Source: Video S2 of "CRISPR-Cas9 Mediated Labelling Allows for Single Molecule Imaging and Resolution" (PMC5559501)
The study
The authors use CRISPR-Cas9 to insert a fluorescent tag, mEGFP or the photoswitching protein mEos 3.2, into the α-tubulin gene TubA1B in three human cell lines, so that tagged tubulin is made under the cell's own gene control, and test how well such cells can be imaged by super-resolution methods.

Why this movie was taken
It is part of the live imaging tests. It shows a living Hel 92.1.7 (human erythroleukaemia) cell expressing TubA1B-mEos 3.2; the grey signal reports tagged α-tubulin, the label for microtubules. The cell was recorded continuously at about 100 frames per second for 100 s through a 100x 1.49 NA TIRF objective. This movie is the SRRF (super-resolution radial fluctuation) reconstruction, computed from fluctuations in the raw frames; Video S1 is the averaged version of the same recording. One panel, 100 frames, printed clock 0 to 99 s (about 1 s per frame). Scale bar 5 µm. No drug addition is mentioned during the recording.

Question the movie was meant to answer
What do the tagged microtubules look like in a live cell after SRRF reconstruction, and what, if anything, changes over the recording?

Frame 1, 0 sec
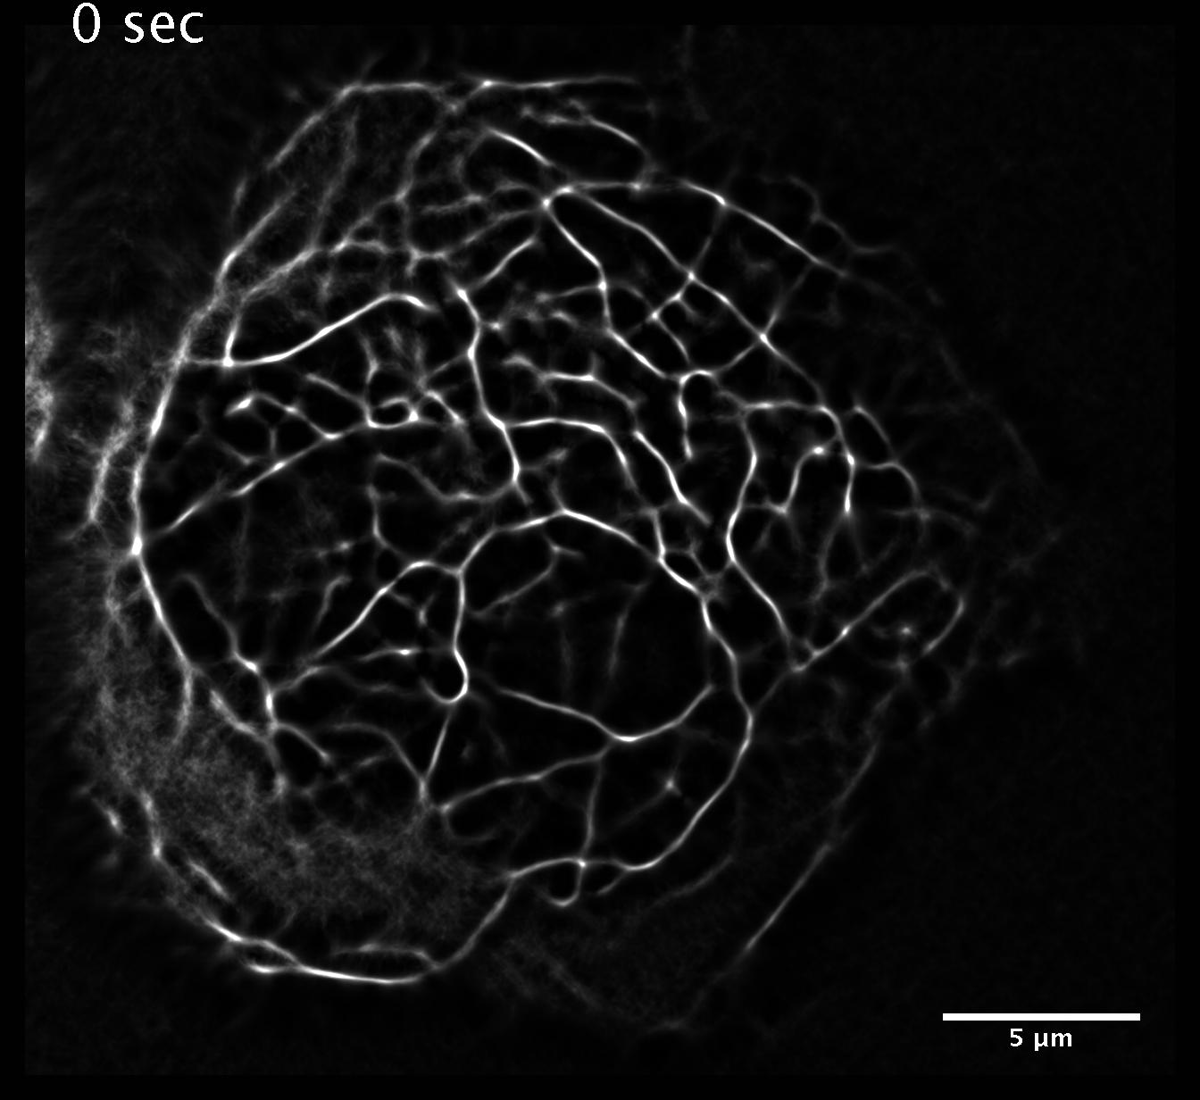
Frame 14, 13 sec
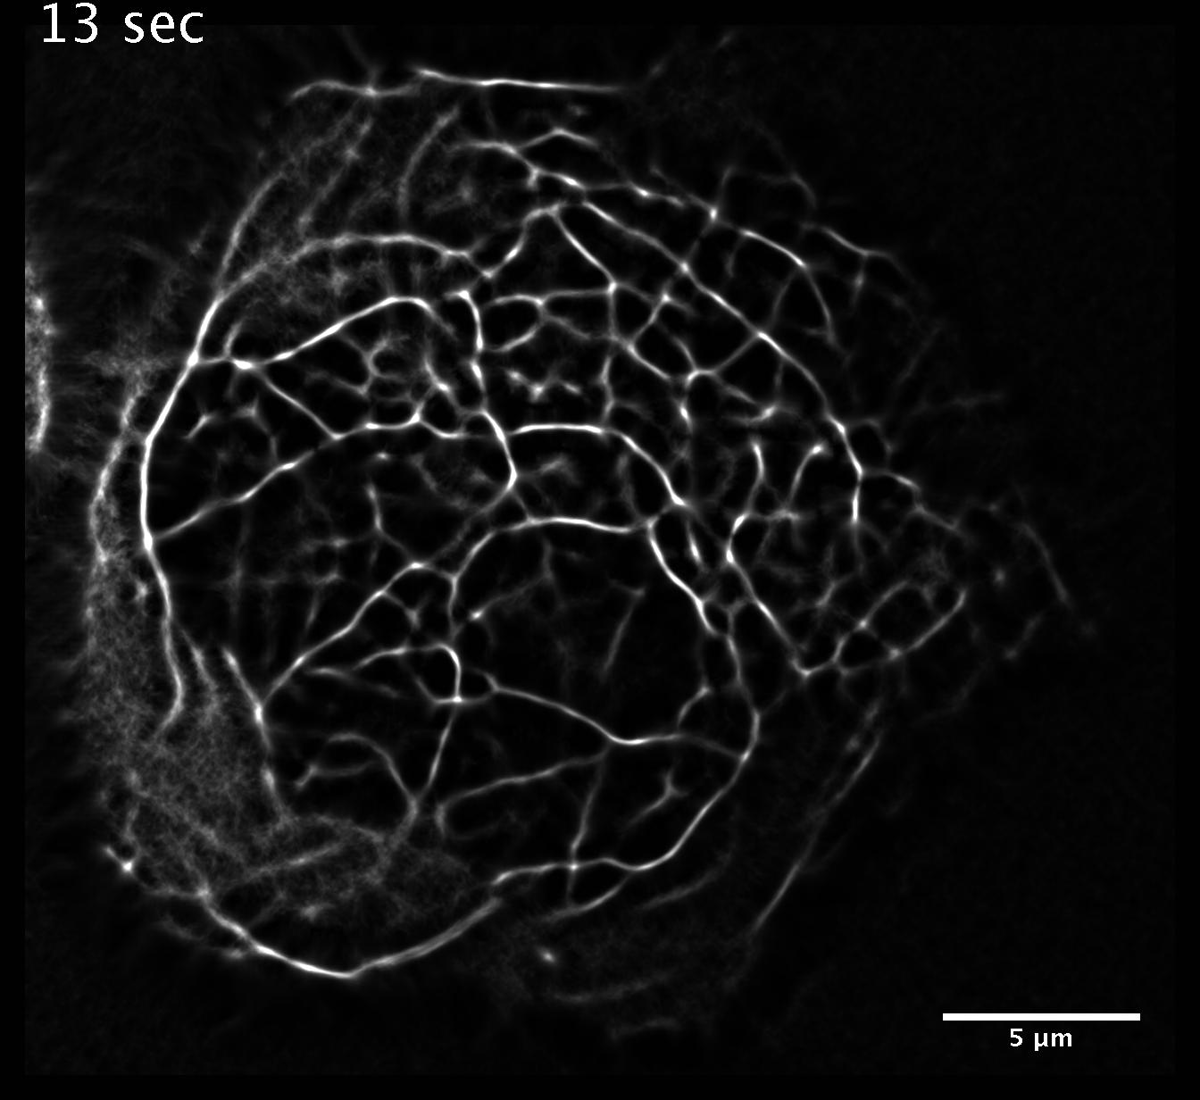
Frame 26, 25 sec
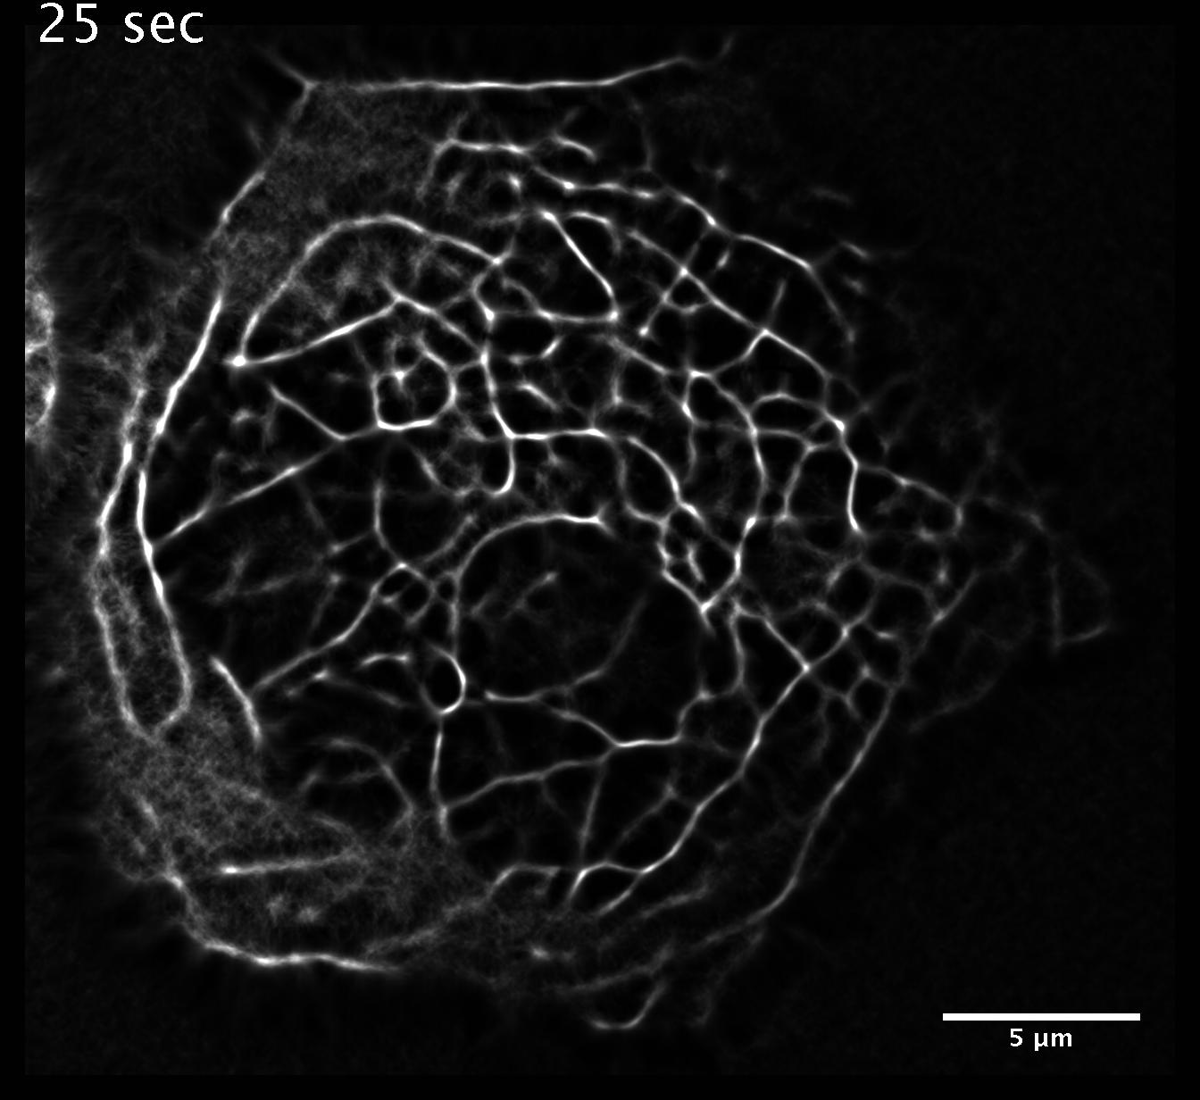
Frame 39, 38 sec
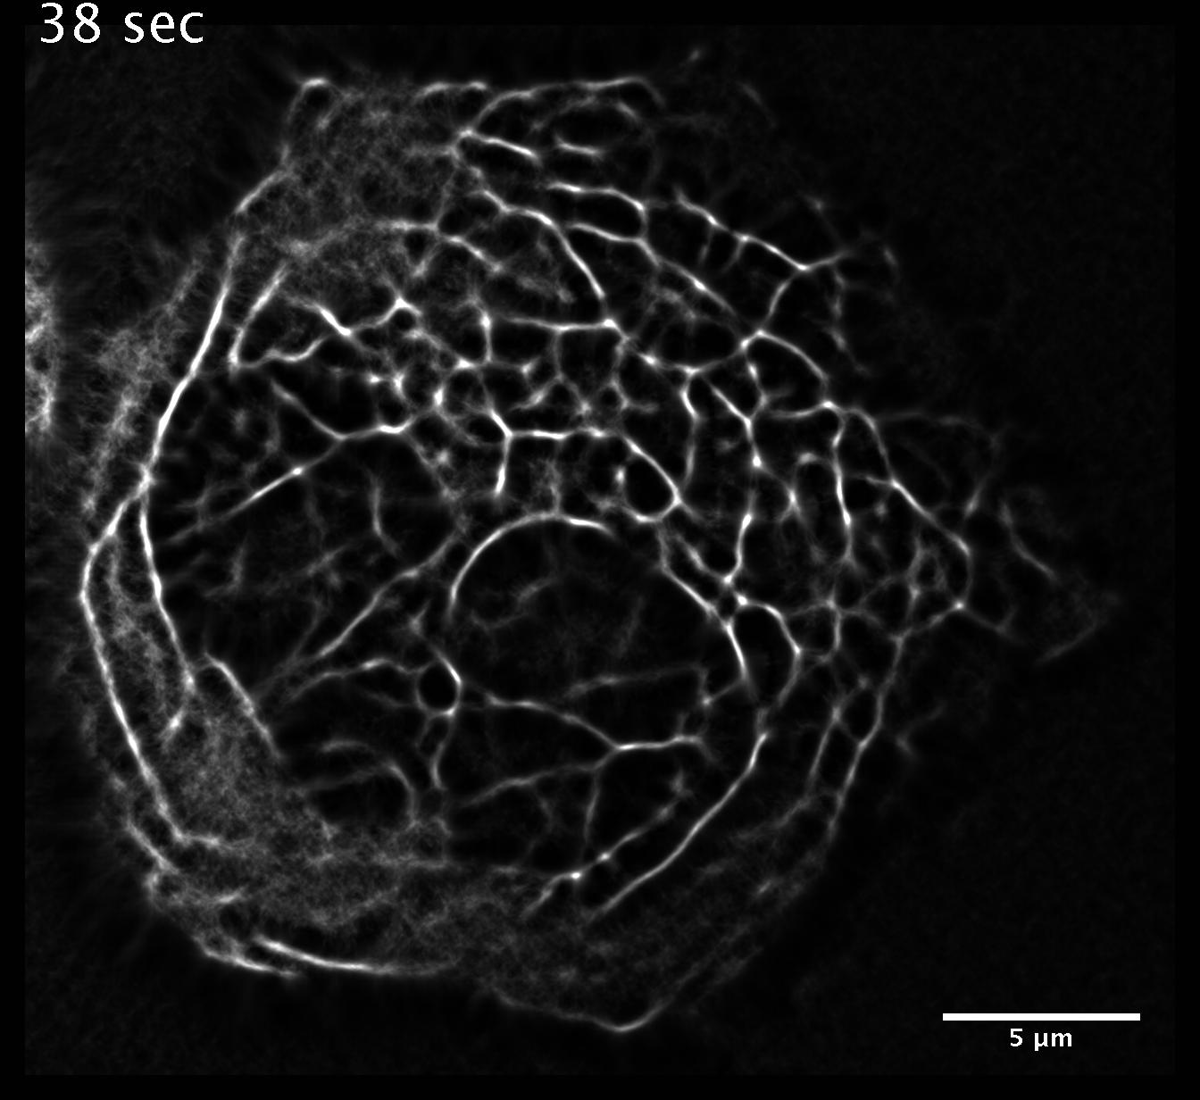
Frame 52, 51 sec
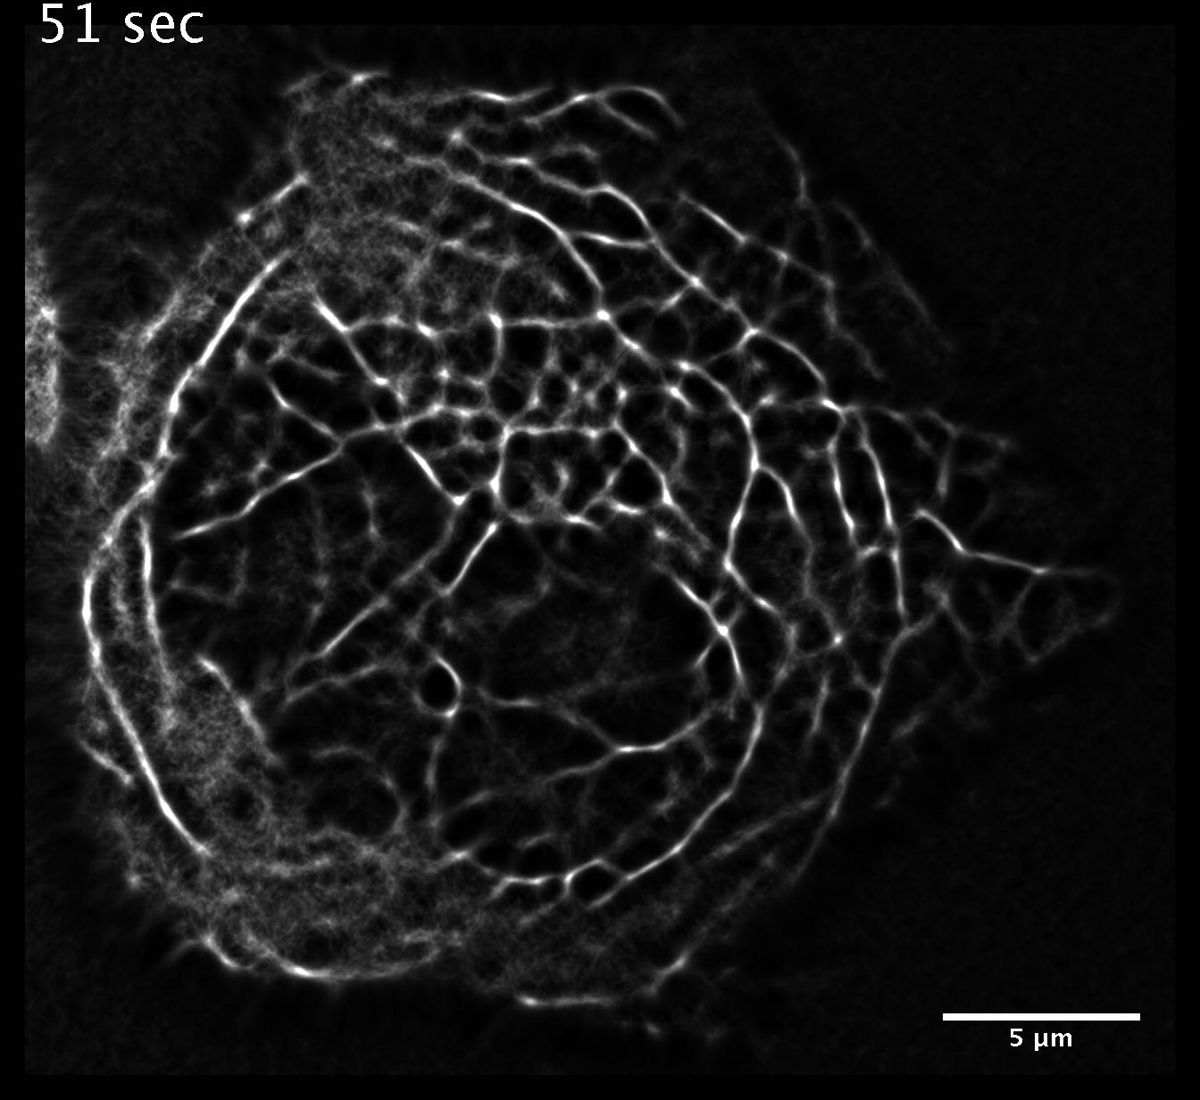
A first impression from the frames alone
Small filament loops form repeatedly at nearly the same spot. Seen: closed loops or hooks appear here at about 0-5 s, as the roughly 2 µm ring at 19-31 s, as a submicrometre curl at about 70-73 s, and as a hook or ring at 83-84 s. Read by eye from the close-ups, their centres lie within roughly half a micrometre of one another. The notes treated these as separate events. Known: free microtubules are too stiff to curl at this radius without force or anchorage. Inference: a fixed cortical motor or anchoring patch, or a rounded organelle that filaments wrap around, may repeatedly loop passing microtubules. Because the mesh here is dense, chance crossings and SRRF merging are serious alternatives.

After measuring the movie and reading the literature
Recurring microtubule loops outline one lasting network hole
In the one cell filmed, ring shapes do come back at one spot, but the three late ones mostly trace a single lasting gap about 1 µm wide in the microtubule mesh, and many other gaps in the same mesh last as long.

The first reader proposed that microtubules are looped repeatedly at one spot, by an anchored motor patch or around an organelle. The decisive tests, a motor or organelle marker and a second cell, cannot be run here: there is one recording of one cell. What can be tested is whether the outlines exist, share a centre, are separate events, and are unusual for this mesh.

They exist: all four named windows hold a closed or hooked outline, and fits add a fifth at 90-92 s. The averaged movie S1, aligned without shift, shows several faintly, so SRRF did not invent them, though S1 is too blurred to prove closure.

They share a centre only in part. Three of five, the late ones, coincide within about 0.1 µm at one radius; the first is about 0.75 µm away and the second nearly twice as large.

The late three are mostly one object. On a fixed circle the rim is at least 90% closed in 23 of 30 frames from 70 to 99 s, and the two side walls stand still. In S1 the centre stays dark through the 76-82 s gap. One real break comes at 87-88 s, after which the hole reopens in the same place; this counts against a purely static hole.

Is the site unusual? For: it outranks nearly all of 444 matched points in episode count, but it was picked after viewing. Against: jittered tracks give no significant excess; 39 other sites at the lower threshold and 4 at the higher have at least three episodes, the best equal to this one; and 21 of 125 other ring sites stay closed as long or longer, against 8 of 300 random points. Lasting ring-shaped holes are thus real and common in this cell's mesh.

I read the finding as a lasting mesh hole whose rim brightens and fades, about 75% likely. Seen: the hole, its fixed place and its brief break. Inferred: that several filaments or bundles, not one curled filament, form the rim. Untested: what keeps it open. A rounded unlabelled body remains possible (about 10%); S1 is dark there, but not exceptionally. In none of the five outlines did I see a filament drawn in, wound and released, so a looping patch is not supported.

The source text and the figures of this recording do not mention loops. The nearest cell result opened is dynein-driven bending against transient pinning points, shown with marked filaments. What is left as new is a description in one cell.

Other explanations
1) A rounded organelle, about 1 µm, that filaments skirt (about 12%). For: fixed centre and radius after 70 s; reopening at the same place after 87-88 s; S1 centre darker than surround for most of the movie (mean -6 grey levels, lowest 9.5% of controls). Against: tubulin signal fills the circle centre at about 10, 60 and 87 s, early holes differ in centre and size, and the S1 value is not extreme. Untested: no marker.
2) Fixed motor or anchor patch looping passing microtubules, the first reader's idea (about 5%). For: pinning and motor bending are known in cells (PMC4790857). Against: in 0 of 5 outlines did I see a filament travel in, wind and leave, and many other sites recur or persist equally. Untested: no motor marker or perturbation.
3) SRRF artefact as the sole cause (about 8%); it may well sharpen outlines late, when hazy texture rises. Against: S1 shows several holes. For: S1 is too blurred (reported widths 0.7-1.2 µm) to prove closure, and SRRF uses the same raw data.
4) Drift, splice, repeated frames: no sign.

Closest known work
Nearest: PMC4790857 (opened, passages). In LLC-PK1 cells microtubules bend by dynein-dependent transport towards stationary, transient pinning points, typically under 1 min. Same: bends that form and relax at fixed places in a live cell. Differs: marked filaments and dynein inhibition there; mesh outlines without traceable filaments here. Left as new: only a description of a lasting ring-shaped mesh hole in one Hel cell.
PMC9719553 (opened, passages): pinned gliding microtubules spiral and break; cites cell curvature mean 0.39 per µm and breaking at about 1.5 per µm. A single-filament loop of 0.5 µm radius would be 2 per µm, which weakens that reading but does not exclude it.
PMC10703683 (opened, passages): SRRF-type methods can give artefacts and non-linear signal.
PMC12056559 (abstract only): simulated pinned filaments on motors rotate or beat.

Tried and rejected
Skeleton-hole detector: missed the visible persistent ring and the 72 s ring; not used. Multi-angle ring score (a check gave no output): found the persistent ring and 19-31 s outline but split or displaced the late curls; support only. Contrast-independent ring template: found the visible rings, weaker on hooks (83 and 85 s score 0.50-0.55). S1 centre-minus-surround as an organelle test: negative but not extreme. Searches on looping, pinning and organelle wrapping showed no report of repeated loops at one cell site; a last search was refused. Fixed-circle closure uses a lenient radial tolerance, so it was calibrated on 125 ring sites and 300 random points.

